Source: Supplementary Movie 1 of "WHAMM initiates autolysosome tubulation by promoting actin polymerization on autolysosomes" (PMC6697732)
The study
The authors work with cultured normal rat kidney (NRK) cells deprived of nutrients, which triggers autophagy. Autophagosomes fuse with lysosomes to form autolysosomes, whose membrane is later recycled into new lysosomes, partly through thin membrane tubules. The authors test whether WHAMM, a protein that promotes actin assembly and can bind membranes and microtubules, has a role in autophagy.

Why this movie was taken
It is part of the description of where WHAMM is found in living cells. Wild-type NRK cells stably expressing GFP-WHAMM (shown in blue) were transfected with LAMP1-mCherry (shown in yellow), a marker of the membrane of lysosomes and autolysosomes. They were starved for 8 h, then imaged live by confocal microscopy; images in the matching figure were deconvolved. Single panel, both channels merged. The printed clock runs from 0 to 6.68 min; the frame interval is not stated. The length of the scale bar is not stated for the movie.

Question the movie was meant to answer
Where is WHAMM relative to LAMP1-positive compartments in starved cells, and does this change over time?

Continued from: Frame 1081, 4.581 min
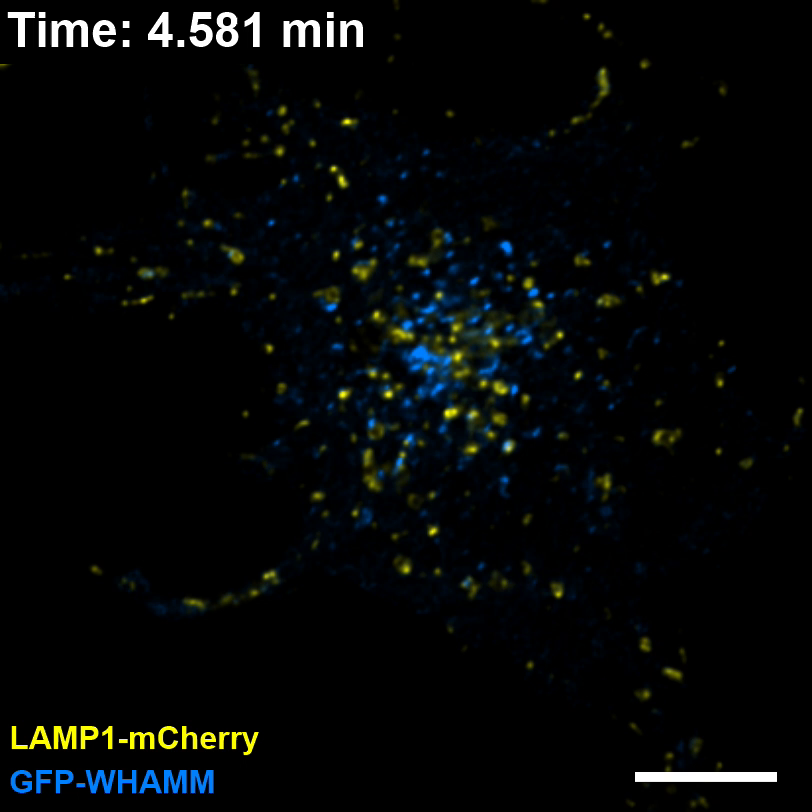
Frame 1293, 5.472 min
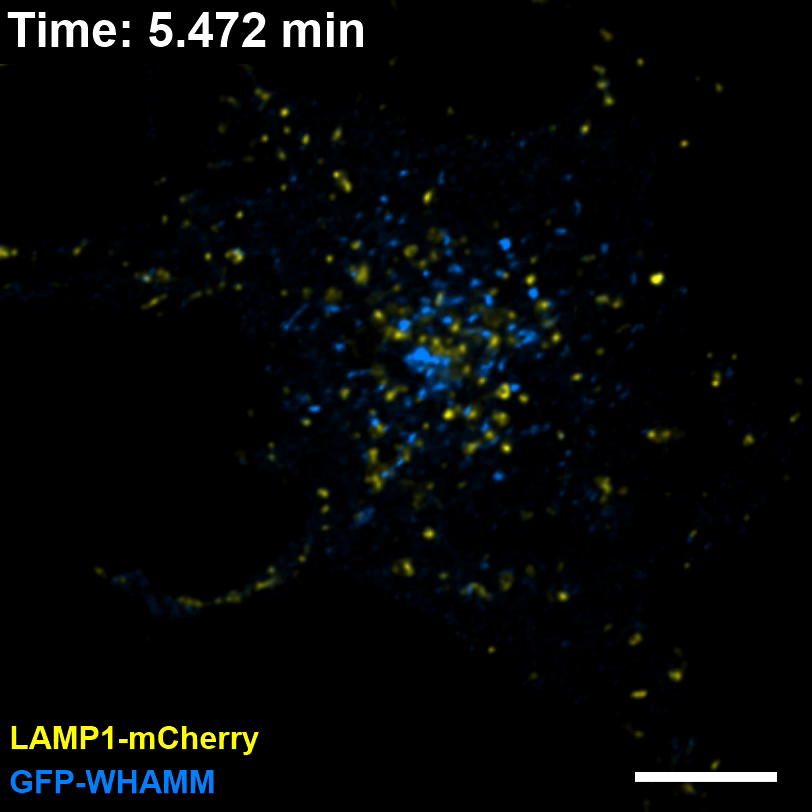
The WHAMM-based tubule in the left part of the cell retracts into its compartment by about 4.7 min, and WHAMM stays on the rounded body, brightest just after retraction. WHAMM can therefore remain after a tubule has collapsed, and here its extension was transient.

WHAMM's association with LAMP1 membranes is also reversible. The compact body left by the shortened stub, below and right of the centre, loses its WHAMM overlap after more than a minute while its LAMP1 stays in place, so WHAMM has probably dissociated, or a WHAMM-bearing neighbour has left. On the ring left of the centre, the crescent shrinks to less than half its extent, and the LAMP1 knob beside it becomes a separate spot. Pinching off would produce this, as would a docked lysosome letting go. WHAMM is still found on the left-extension rod. At the lower edge, a compartment spreads into a low arch with WHAMM at one end.

Near the upper right edge, the curved LAMP1 line shortens within about 8 s and leaves scattered spots. Tubule fission or small lysosomes dispersing would both do this. An irregular compartment at the right becomes compact and bright without clear WHAMM.

Below the centre, WHAMM forms a line reaching a LAMP1 chain, perhaps along a microtubule or membrane tubule. The central WHAMM pool stays largely separate from LAMP1.

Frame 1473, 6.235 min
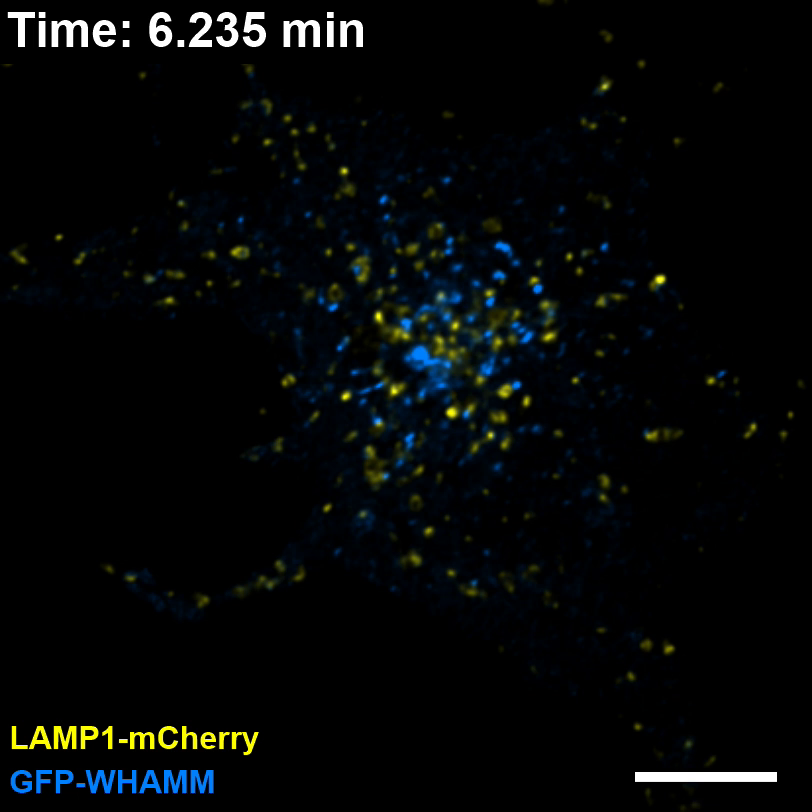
WHAMM strengthens on some LAMP1 compartments and leaves others late in the starvation response, so these contacts are being renewed as well as ended. Above and left of the central cluster, the large compartment opens into a C-shaped contour, and the weak WHAMM patch on it brightens within about 15 s and fills the mouth of the C to the end of the interval. Renewed recruitment to a local membrane domain would explain this, as would docking of a WHAMM-bearing neighbour. No LAMP1 tubule is clearly seen there. On the ring left of the centre, the shrunken WHAMM patch recovers from about 5.7 min, extending that contact beyond six minutes. By contrast, the compartment in the left part of the cell that had put out a tubule loses most of its WHAMM after about 5.8 min.

The left-extension rod comes apart into several LAMP1 pieces, and WHAMM stays with the middle one. A WHAMM domain retained through fission would look like this, but so would a row of small lysosomes spreading out. Farther up, an elongated LAMP1 profile without evident WHAMM resolves into a bright spot and a dimmer body, through fission or separation of neighbours.

WHAMM without LAMP1 also reshapes: a compact body at the upper edge of the central pool lengthens into a bent rod, and short streaks radiate leftward from the pool, probably along microtubules or non-lysosomal membrane tubules.

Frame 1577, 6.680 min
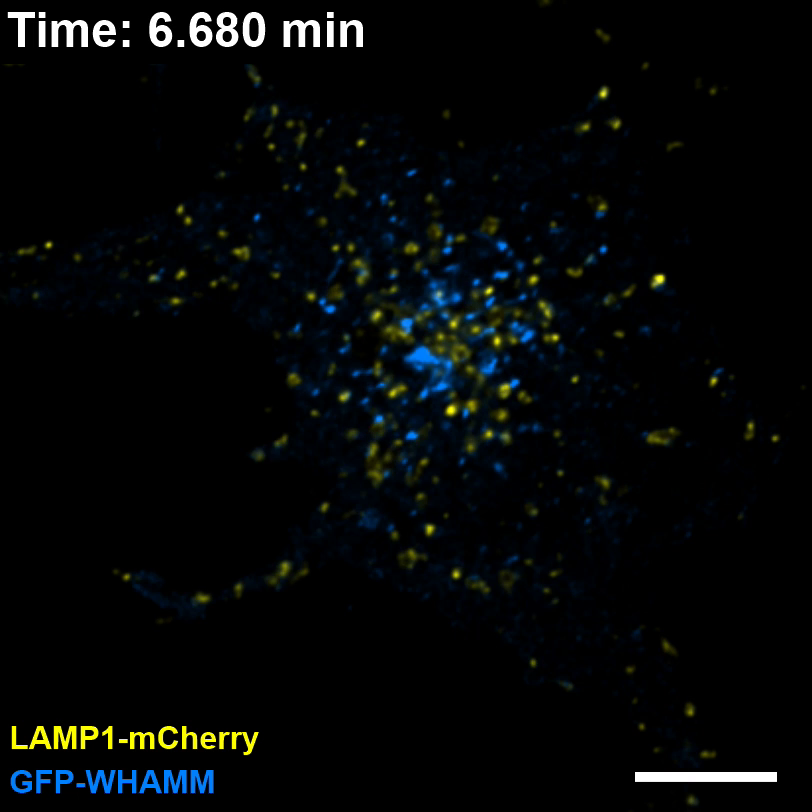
WHAMM holds on to several LAMP1 membranes to the end, at changing strength. On the C-shaped compartment above and left of the central cluster, its patch dims by about a third but stays in the mouth of the C and increasingly overlaps the LAMP1 body. A thin WHAMM streak without LAMP1 appears just to the left and lasts many seconds. Because the patch is still there, the streak is more likely a separate microtubule-bound or tubular pool than WHAMM transferred from the compartment. WHAMM also remains at the lower edge of the ring left of the centre, now at full strength again, and on the middle piece of the former rod in the left extension.

Farther up, the dim LAMP1 body beside the bright spot becomes three-armed without clear WHAMM. This weakens complete fission as the earlier explanation, since a thin link or continuing apposition remains possible. In the central pool, the bent WHAMM rod becomes compact in the last few seconds.

Over the movie, WHAMM occupies parts of selected LAMP1 compartments, for seconds to minutes, and at times the base of an extension, while much of it stays elsewhere. Its role in tubulation would need perturbation and actin labelling.

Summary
In starved NRK cells, autolysosomes digest captured cytoplasm; other work shows that their membrane is then recycled into lysosomes through LAMP1 tubules pulled along microtubules by KIF5B (PMC10860245). WHAMM could help by binding membrane and microtubules and activating Arp2/3 to build branched actin. Here, after 8 h of starvation, LAMP1 marks rings, spots and elongated organelles, while WHAMM forms puncta, rods and streaks concentrated centrally. WHAMM occupies one side or end of selected LAMP1 compartments. It stays, at varying strength, beside one ring left of the centre and on a rod in the left extension for the whole movie, and on a large compartment above that ring from about 1.6 min to the end. Other contacts form or end within seconds to minutes. In a few cases an extension grows where WHAMM sits: a knob beside the ring's patch (from about 1.0 min), a beaded profile below and right of the centre (2.0–3.3 min), and a thin tubule from a ring-like compartment in the left part of the cell (4.0–4.6 min). Images come only every 3.8 s, in one plane, so fission, neighbours separating and focus loss cannot be told apart.

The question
The movie answers it largely. WHAMM lies on or against part of a minority of LAMP1 compartments, while most WHAMM is separate from LAMP1. Outside the crowded centre, roughly 4–15% of LAMP1 peaks lie beside WHAMM, depending on how bright a spot must be, about one and a half times what arises when one channel is shifted; single overlaps therefore prove little, and persistence is the stronger evidence. The ring's patch (1.146, 2.736, 4.581 and 6.680 min) shows lasting association. The left-hand ring shows WHAMM at the base of a tubule (4.581), which retracts by 4.7 min while WHAMM stays, and WHAMM is mostly lost after 5.8 min. The profile below and right of the centre has WHAMM at its upper end (2.736), becomes a compact body overlapped by WHAMM (4.581), and later loses that overlap while LAMP1 remains (5.472). So contacts are both persistent and reversible. Confocal resolution cannot prove that WHAMM is bound to LAMP1 membrane, and no fed or WHAMM-depleted cell shows whether the association depends on starvation or matters for tubulation.

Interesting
First, LAMP1 extensions shorten reversibly, and several have no evident WHAMM, such as the body below the left-extension rod that lengthens and parts in two (2.74–3.05 min). Motor pulling may be opposed by membrane tension, with WHAMM needed only briefly, at the base, or at some sites. I am fairly sure of the shape changes, but not of the mechanism. Faster volumetric imaging with labelled actin and microtubules, with and without kinesin or Arp2/3 inhibition, would test it.

Second, WHAMM rods and streaks without LAMP1 bend, shorten and vanish (for example 1.97–2.35 min). They are probably ER–Golgi tubules or WHAMM on microtubules. Their motion is clear, their identity unknown. ER, Golgi, tubulin and actin markers, plus mutants unable to bind microtubules or activate Arp2/3, would separate these.

Third, central WHAMM becomes more clumped: from about 2.5 min puncta merge into one patch, which ends at more than twice the size of the largest early one, while total WHAMM signal hardly changes. Membrane clustering or WHAMM assembly could explain this; focus drift might too, so confidence in the cause is low. LAMP1 signal meanwhile falls by about 40%, probably by bleaching, so dim late LAMP1 membranes may be missed. Three-dimensional imaging of many cells at endogenous WHAMM levels, plus photobleaching recovery, would test it.

